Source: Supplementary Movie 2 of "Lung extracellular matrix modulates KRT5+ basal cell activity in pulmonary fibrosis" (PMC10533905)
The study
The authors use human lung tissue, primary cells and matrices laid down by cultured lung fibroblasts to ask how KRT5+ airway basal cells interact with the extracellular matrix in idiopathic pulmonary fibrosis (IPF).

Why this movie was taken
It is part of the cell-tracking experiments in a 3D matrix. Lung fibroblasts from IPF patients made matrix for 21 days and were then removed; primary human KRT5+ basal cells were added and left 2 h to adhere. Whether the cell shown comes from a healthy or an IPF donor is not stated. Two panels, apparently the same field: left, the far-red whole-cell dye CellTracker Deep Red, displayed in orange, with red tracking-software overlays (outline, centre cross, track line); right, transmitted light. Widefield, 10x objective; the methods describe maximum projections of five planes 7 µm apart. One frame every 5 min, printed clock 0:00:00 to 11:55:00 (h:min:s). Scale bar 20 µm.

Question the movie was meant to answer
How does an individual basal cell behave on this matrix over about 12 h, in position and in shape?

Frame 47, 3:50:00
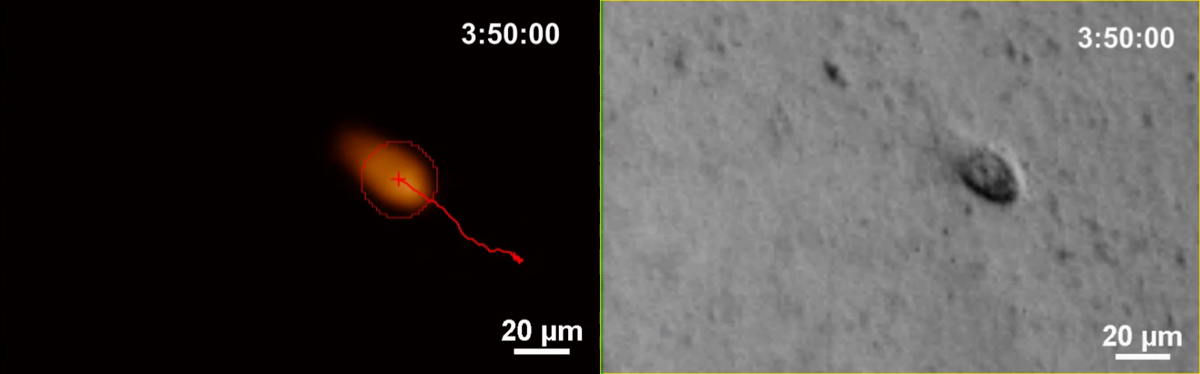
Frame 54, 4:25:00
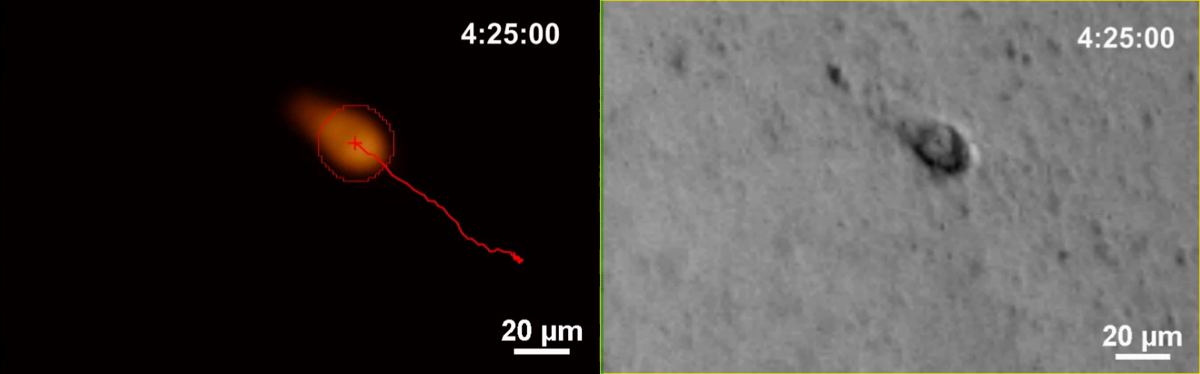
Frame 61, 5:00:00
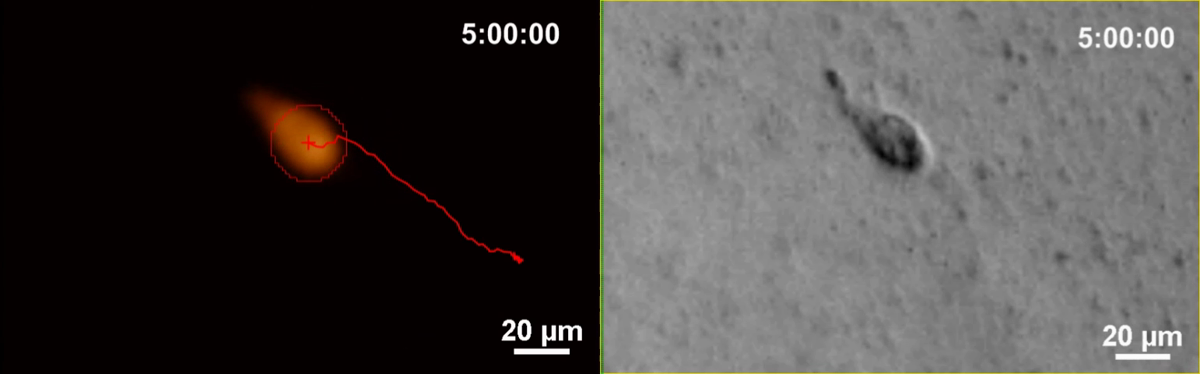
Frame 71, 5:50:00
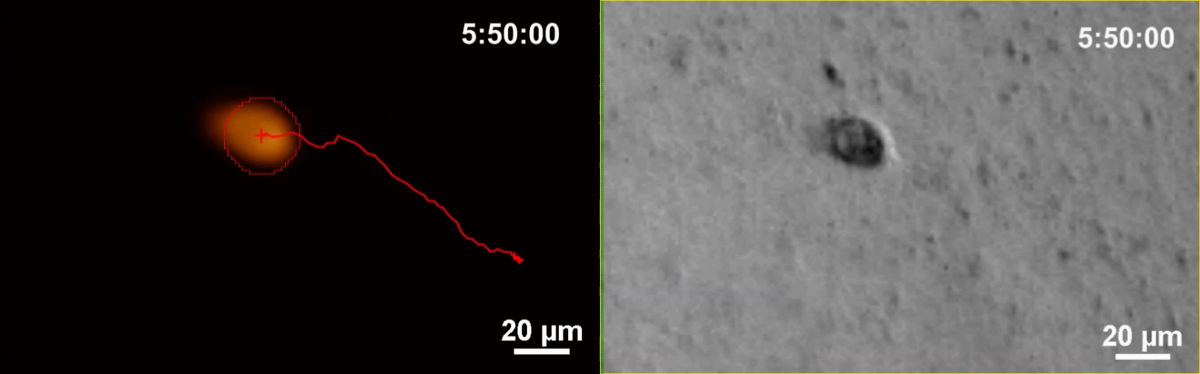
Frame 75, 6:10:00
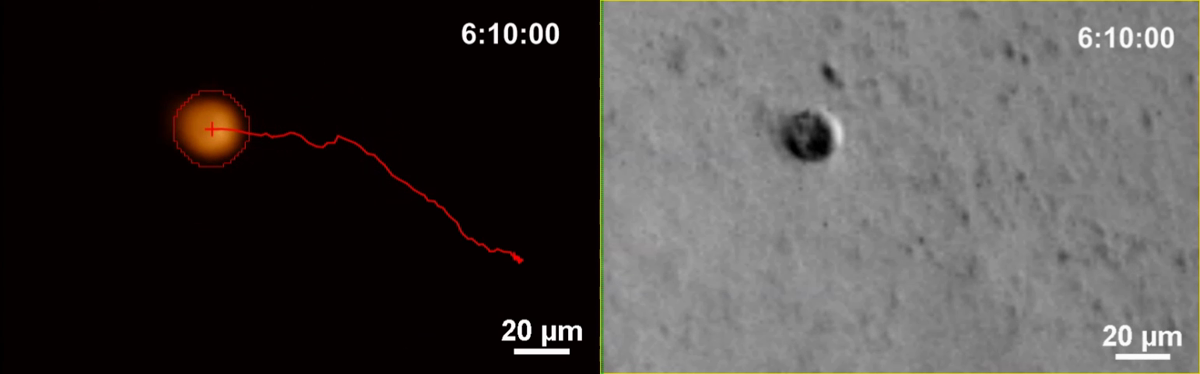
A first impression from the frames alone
The cell loads the matrix like a spring, then tension falls in two steps: rear release, then loss of the front process. Seen: the dark mark is drawn nearly 6 µm towards the cell by about 4:45-4:50, while the body is slowest and its rear is pointed. The mark springs back to under 4 µm as the rear rounds at 5:00, then to about 2 µm as the narrow process disappears by 5:25. Transmitted light shows an almost continuous strand from body to mark at 4:45-5:05, although CellTracker stops short of it. Established: contractile cells load fibrous matrix through adhesions and the matrix recoils when these fail. Inference: the two drops separate rear and front adhesion failure, and the dye-poor strand is either a very thin process or a matrix fibre pulled taut. The loss of the process is followed by a turn of about 40°, so loss of a loaded grip may reset steering.

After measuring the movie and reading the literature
A lung cell stretches its matrix, then releases
In one movie, one crawling human airway basal cell dragged one spot of matrix ahead of it and one behind it inward by several micrometres, and both sprang part of the way back within the same five-minute frame as its tail rounded up.

The tests that would prove the mechanism cannot be run on this movie: myosin or integrin inhibition, labelled adhesions, and faster imaging. The claim rests on one cell, one event and two matrix marks.

What is seen is clear. The dark mark ahead of the cell is drawn toward it, distinctly by 3:45 and to a peak of 6.2 µm at 4:50. Earlier pull, when the cell is 90-100 µm away, is within the spread of other marks. Between 4:55 and 5:00 the mark springs back 1.5 µm as the cell's aspect ratio starts falling from 2.06 to 1.51. A second mark, behind the cell, had been dragged forward by about 3 µm and falls back by 1.0 µm in the same frame. Alternative templates agree. Of 15 marks tracked well throughout, only these two respond; the other 13 change by no more than 0.25 µm on the inward side of zero. Opposite movement at the two ends excludes drift and shows a contractile dipole being unloaded. Rear adhesion failure is the likely cause but is inferred.

The second drop is partly supported. As the front process disappears, the front mark falls a further 0.89 µm while the rear changes by 0.05 µm and the 13 others by at most 0.25 µm. This suggests a front-only release. However, one step followed by slow relaxation fits the front curve as well as two steps, so abruptness is unproven.

Two claims fail. The body is slowest at 5:25-5:35, not at peak pull. The turn begins before the process is lost, so lost grip does not explain it. The strand's nature cannot be settled; panel offsets make the dye gap approximate.

Some evidence is untidy: most marks were too poorly tracked to serve as controls, one weak mark seemed to move away from the cell, and the return pull is a single instance with displacement left over. No clean repeat was found in 3 other movies, though not every hit was inspected.

Figs 4 and 5 and the passages and supplements searched describe tracks and speed, not matrix movement. Stretch and recoil with two-way bead movement on tail rupture is known (PMC6414652), as is two-ended pulling in cell-derived matrix (PMC9395190), in other cell types. What remains new is one instance in a primary airway basal cell, without an immediate forward jump.

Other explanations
(1) As an addition: a separate front release at 5:20-5:30. About 0.5. For: process disappears; front falls 0.89 µm, rear 0.05. Against: the curve does not need a second step.
(2) General drop in contractility without adhesion failure: about 0.15. For: both poles relax together. Against: rear rounding in the same frames and a later front-only fall.
(3) Drift, focus or registration: <0.03. The two marks move in opposite directions and 13 of 13 others show no step.
(4) Tracking contamination by strand or cell: <0.05. Small, late and event-time templates and the darkest pixel agree.
(5) Loss of loaded grip resets steering: about 0.05; the turn comes first.
(6) Strand is a thin process or a taut fibre: cannot tell at 10x/0.30 NA.

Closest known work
Nearest: PMC6414652 (opened), slingshot migration. Same: contractile stretch of fibres, trailing-edge rupture, recoil with forward and rearward bead displacement. Differs: synthetic fibres and collagen; fibroblasts, stem cells and cancer lines including a squamous carcinoma; the body jumps forward at recoil.
PMC9395190 (opened): fibroblasts in soft (about 50 Pa) cell-derived matrix form contractile dipoles on both sides of the nucleus, phase-shifted when migrating. Same: matrix type, two-ended pull. Differs: fibroblasts, periodic cycles, not one large release.
PMC6863396 (abstract only): rear retraction in 3D matrix via membrane tension; possible mechanism, untested here.
Left as new: the cell type (primary airway basal cell) on IPF fibroblast matrix, and recoil without an immediate jump, in one event. No closer report in checks.

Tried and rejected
Drift, duplicate frames (none identical) and template contamination: rejected. Two-step against one step plus decay: not distinguishable.
Against or awkward: 27 of 42 marks failed the score cut in a check and cannot be used as controls. Among weakly tracked marks, number 11 appeared to move AWAY from the cell (-1.5 µm at 3:00, score 0.91; -2.9 at 4:20, score 0.70), number 40 likewise, and number 19 toward it by 1-2 µm without a step. The return pull is a single instance, and the mark stays 1.5-1.9 µm displaced when the cell has moved 40-94 µm away, so lasting deformation or an altered mark is possible. The apparent jump at 10:00-10:25 is the cell covering the mark and is not counted.
Other movies: an automated search recovered the main event in a copy reduced to 1.32 µm/px, but also gave 2 further hits there that are not matrix recoil I can vouch for; it gave 20 hits in Movie 3 and 1 in Movie 4. I viewed five and one: each patch was a cell or beside one. Several others lie in the time label or scale bar; a few were not inspected.

